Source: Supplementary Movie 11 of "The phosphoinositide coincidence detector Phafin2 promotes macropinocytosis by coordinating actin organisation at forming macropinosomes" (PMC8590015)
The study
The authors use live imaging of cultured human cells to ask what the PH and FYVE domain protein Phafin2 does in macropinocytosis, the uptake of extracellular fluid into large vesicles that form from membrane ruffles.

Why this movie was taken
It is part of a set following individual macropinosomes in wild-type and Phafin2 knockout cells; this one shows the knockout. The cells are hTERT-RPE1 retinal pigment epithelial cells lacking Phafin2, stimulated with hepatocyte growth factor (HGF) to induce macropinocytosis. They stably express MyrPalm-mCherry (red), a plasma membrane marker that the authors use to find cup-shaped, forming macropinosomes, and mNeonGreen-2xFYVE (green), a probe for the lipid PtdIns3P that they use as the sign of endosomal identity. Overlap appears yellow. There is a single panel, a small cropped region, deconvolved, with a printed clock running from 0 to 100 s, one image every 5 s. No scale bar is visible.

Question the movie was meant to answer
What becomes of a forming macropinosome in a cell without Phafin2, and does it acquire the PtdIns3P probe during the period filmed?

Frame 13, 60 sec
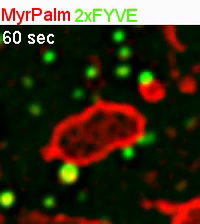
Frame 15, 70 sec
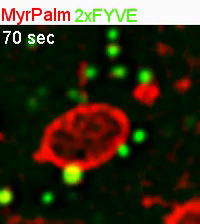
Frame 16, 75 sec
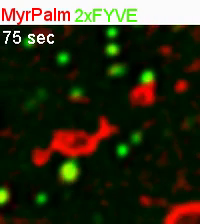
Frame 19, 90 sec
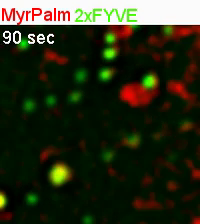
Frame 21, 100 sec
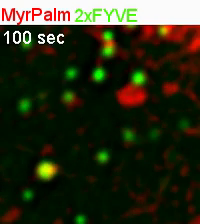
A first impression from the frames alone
A second large MyrPalm compartment vanishes about 10 s after the first, leaving only its side strand. Frames: the large ring keeps a similar position through 70-80 s, with a thin MyrPalm strand on the side facing the crop interior. By 85 s the ring is gone and a faint strand remains near the old side arm, rather like the filmed remnant. No 2xFYVE coat is visible on the part of the ring in view. The notes used this ring only as a focus check. Inference: it may be another failed macropinosome, so losses could cluster in time through a regional change in tension, actin or the surface. A regional focus change could also produce both losses, which would weaken the focus argument for the first.

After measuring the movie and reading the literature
A second vesicle vanishes near the first
In one cell lacking Phafin2, a second large vesicle at the picture's edge abruptly withdraws about 10 seconds after the filmed one collapses; it is probably another case of the failure the paper reports, but the cropped, single-plane view cannot prove a collapse and one pair cannot show coordination.

Not testable here: there is no wider field or z-stack, so complete collapse of the second compartment, its cause, and whether collapses cluster remain untested.

What is seen, once in one movie: a second large MyrPalm-bounded ring, cut by the crop, withdraws between 80 and 85 s. Its visible area goes from 634 to 134 to 25 px over 80-90 s; the filmed ring drops from 4810 to 1557 px between 70 and 75 s. The gap is about 10 s at 5 s sampling. Two details of the first report need correcting. A smaller, dimmer body remains in the corner at 85 s, and the side strand existed before and outlasted the ring. The visible wall has no PtdIns3P probe above background.

Artefacts: whole-field drift and defocus are small (median 1 px; sharpness ratio 0.96). However, no green spot lies within 100 px of the corner, so focus at this ring has no green check. A rigid shift of the ring out of the crop also fits the 85 s image. The same test wrongly gives that shift for the first ring when it is cropped alike in 2 of 4 windows, so it cannot decide. The edge appears more tightly curved afterwards (best radius 10-12 px against 35-38), which favours shrinkage, but the bootstrap range reaches the old radius at one of two thresholds.

The likeliest explanation, at about 65%, is another failed forming macropinosome. The paper reports that only about 20% of these succeed in knockout cells, the rest receding to the plasma membrane. Movie 12 shows one more clear collapse, and the wild-type vesicle in Movie 10 gains the probe. Exit from the crop or from the focal plane together keep about a third of the probability.

Coordination is not supported. With most attempts failing, two neighbours failing 10 s apart is unsurprising (inference; no lifetime distribution). In Movie 12 neighbours outlast the collapse, and the Movie 18 pair is ambiguous: 0 clear pairs of 2 other knockout sequences. The paper scores vesicles singly. In macrophages, cups can shrink and disappear in large numbers after Rac1 is switched off, and PI3K block causes similar collapse, so failed closure is well known.

A by-product, by eye only: the Fig. 5i panel labelled 85 s appears to be the movie's 75 s frame, with the second ring still present.

Overall: a real disappearance, most likely an ordinary extra example of the reported phenotype.

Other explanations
1) Sideways exit from the crop, about 18%. For: the 85 s patch is fitted by a 21 px downward shift, and the last signal is in the corner. Against: matched spots move about 1 px and the strand about 3 px; the wall had been advancing into the crop; the corner body is dimmer (maximum about 170 against 255) and probably tighter. The shift test itself is not diagnostic.
2) This vesicle leaving the focal plane, or a local focus change, about 15%. For: one plane shown; the remnant is dimmer and smaller, as the cap of a dome would be; no green spot within 100 px to check. Against: whole field stays sharp, strand remains. For the first ring a whole-field focus jump is unlikely, but a vesicle-specific rise is not excluded by this test.
3) Coupled collapse by tension, cortex or a shared opening, about 13% overall (about 20% if the collapse is real). For: 10 s gap. Against: one pair; neighbours outlast a collapse in Movie 12; no tension or actin signal here.
4) Splicing or display artefact, under 2%. Against: other objects continuous.

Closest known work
Nearest: PMC8590015 (source, opened in passages): same cells, probes and failure; it scores vesicles singly, so only the timing of this neighbour is unreported. PMC8203412 (opened in passages): about 70% of optogenetically induced premacropinosomes in RAW264 macrophages disappear after Rac1 is switched off, many by becoming Rab10 tubules, and the body shrinks in place. There, a common experimental switch precedes the loss of many cups; no neighbour-timing statistic was found. PMC8355319 (opened in passages): with PI3K blocked, spherical ruffles seem to close, then collapse back; neighbouring ruffles can differ in outcome. PMC4689489 (opened in passages): scores ruffles failing to give macropinosomes. PMC4359923 (abstract only): contraction of actin coats on fused secretory vesicles, an analogue. Left as new: only the unproven question whether collapses cluster.

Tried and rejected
Rigid-shift test for sideways exit: rejected as uninformative, because a cropped view of the first ring's collapse gives the same shift in 2 of 4 windows. Radius test: tighter best fit but intervals too wide to decide. Circle series over all frames failed (rms 4-10 px in most). My earlier statement that the corner body could not be an arc of the old curvature, and that green spots lie near the second ring, is withdrawn. Movie 18 pair not counted, as FilaminA loss may be coat shedding. Searches for synchronous or neighbouring collapse found none (titles and abstracts only).

